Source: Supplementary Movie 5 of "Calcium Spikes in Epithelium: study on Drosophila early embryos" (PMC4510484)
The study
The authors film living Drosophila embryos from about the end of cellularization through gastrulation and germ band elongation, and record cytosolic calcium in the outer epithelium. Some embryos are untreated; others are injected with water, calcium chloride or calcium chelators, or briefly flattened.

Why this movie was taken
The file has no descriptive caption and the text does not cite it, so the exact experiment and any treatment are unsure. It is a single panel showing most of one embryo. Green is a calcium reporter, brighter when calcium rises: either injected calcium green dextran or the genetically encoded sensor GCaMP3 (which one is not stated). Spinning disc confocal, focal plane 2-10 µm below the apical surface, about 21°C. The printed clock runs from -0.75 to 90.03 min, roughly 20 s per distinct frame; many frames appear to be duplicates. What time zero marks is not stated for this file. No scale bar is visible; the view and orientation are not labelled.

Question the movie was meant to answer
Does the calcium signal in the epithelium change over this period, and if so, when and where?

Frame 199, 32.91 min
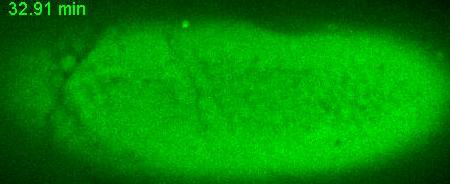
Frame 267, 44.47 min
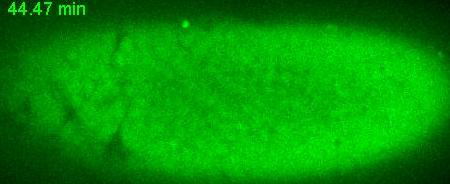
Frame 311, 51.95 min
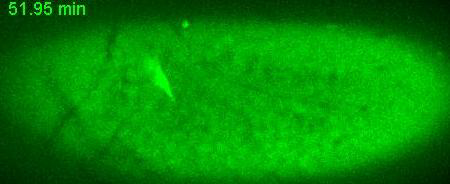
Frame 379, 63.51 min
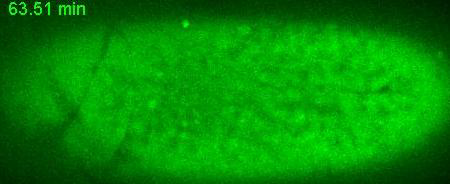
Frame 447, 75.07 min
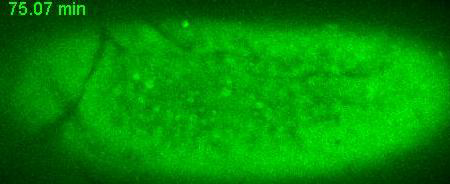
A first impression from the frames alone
The long tapered bursts may outline single amnioserosa cells. Seen: at 51.10-51.95 min the lit patch is a spindle aligned with the oblique dorsal seam. At 66.57 min another is drawn out along the embryo's long axis, beside lengthwise dark streaks. If the embryo is about half a millimetre long, as is typical, each is a few tens of micrometres long, much longer than an ordinary ectoderm cell is wide. Established: amnioserosa cells flatten and elongate greatly during germ band extension, and the tissue is drawn out between the limbs of the extended germ band. Inference: both patches could be single giant cells of that tissue, which would explain their size, sharp tips and alignment without requiring many coupled cells. It would make the amnioserosa calcium-active much earlier than dorsal closure.

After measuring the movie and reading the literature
Two long calcium flashes, cell identity unproven
Two long calcium flashes appear in one living fly embryo, but in neither could the lit patch be shown to be one giant cell, and nothing in the movie shows which tissue they belong to.

The two tests that would settle this, a membrane outline and an amnioserosa marker, cannot be run on this single-channel movie. The alignment test was run and did not support the claim. Control bursts for my outline and kinetic tests were not run.

Seen: two of two patches are real calcium flashes. The first, frames 304-318 behind the head cleft, is the longest and most elongated of 43 detections (43 x 13 px, aspect ratio 3.3). The second, frame 397 mid-flank, is long but not outstanding: aspect ratio 2.0, while 8 of 43 detections, including the first burst, reach 2.4. Its drawn-out shape lasts one frame. At a typical embryo length they are roughly 50 and 40 um, but the Fig. 5 scale bar implies about half that, so size cannot name the cell.

One cell or several? Against one cell: at the only site that fired twice, the two firings lit different areas (overlap 0.43-0.48, against 0.86-0.87 for consecutive frames; measured drift 2.5-4.4 px, best-fitting shift 8 px). In the first burst, lobe and tip fluctuate almost independently (r=0.19), and it fades into two spots 18-20 px apart. For one cell: the first burst fills in about 20 s, several times to over ten times faster than the paper's 0.1 um/s cell-to-cell spread; its lobe and middle correlate (r=0.59); the fitted components overlap; the second burst's outlines overlap 0.74-0.75 after an 8 px shift; and 97% of the paper's spikes are single-cell. Clipping at 255 hides internal detail. I lean to a few adjacent cells, about one in two.

Which tissue? Untested. Amnioserosa cells do form aligned spindles in a horseshoe strip, and Fig. 5 shows what appears to be this embryo as a lateral view, so the place is possible. But the first burst traces back between two dorsal folds, either possibly the cephalic furrow; elongated bursts occur elsewhere; and a ventral movie appears to hold one elongated lit cell, judged by eye (a check or 26 sheets).

The nearest paper is the source itself. It already reports spikes in dorsal amnioserosa-precursor regions and groups of 2-10 cells; its map draws dots. What is left is the shape of one burst, and of a less unusual second, in one embryo.

Conclusion: flashes confirmed; strong elongation in one of two; single giant amnioserosa cells unproven. Membrane plus Hindsight labelling, imaged without clipping, would decide it.

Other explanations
A. One elongated amnioserosa cell per burst (first reader), about 0.2. For: fast filling, r=0.59 lobe to middle, tapered end; amnioserosa cells are aligned spindles in a horseshoe strip at stages 10-11; Fig. 5 labels what looks like this embryo lateral. Against: outline change (1 of 1 sites tested) and uneven kinetics (1 of 1 bursts tested); 7 other detections have aspect ratio >=2.4, several beside head folds or at the embryo edge; no marker. Mid-stage amnioserosa apical circumference is 44 um, so at most ~22 um long, though fully elongated cells are longer.

B. One elongated ordinary ectoderm or head cell, about 0.2. For: burst 1 back-tracks to about (155,63) at frame 195, between two transverse dorsal folds, either of which could be the cephalic furrow; elongated bursts elsewhere. Against: unusual length, if the 1.1 um/px scale is right.

C. Motion smear, focus change or camera artefact, <0.05. Burst 1 lasts 15 frames while neighbouring texture and the edge bead stay unchanged by eye.

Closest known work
NEAREST: PMC4510484 (source; opened): same spikes, very probably the same embryo; already reports spikes in dorsal amnioserosa-precursor regions and groups of cells. Left as new: only the description of one spindle-shaped burst and one elongated recurrent burst. Tissue assignment is not established, so it is not a new result.

PMC11234378 (opened, passages): amnioserosa cells as aligned spindles, stages 10-11; same shape and general place; a search for 'calcium' returned no passage.

PMC3817131 (opened, passages): mid-stage amnioserosa apical circumference 44.2 um; no calcium in passages returned.

PMC9574642 (opened, passages): amnioserosa review; 'calcium' returned no passage.

PMC3629559 (not opened; search abstract only): wound-triggered calcium flash through gap junctions in the embryo epidermis.

The source's ref. 40, single-cell calcium rises in dorsal closure, was not opened.

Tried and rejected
Texture orientation as evidence of alignment: inconsistent, low coherence at the sites. Background brightness as a tissue marker: shallow gradients. Back-tracking to a fate map: ambiguous between two folds. Two-component factorisation as proof of two cells: components overlap and three fit better, supportive only. Duplicate frames: none found. Other movies: wrong view or field, sampled only. Literature: six searches of the open subset on amnioserosa or early embryo calcium gave no early amnioserosa calcium study; not proof of absence. Not run: control bursts for the outline and kinetic tests.

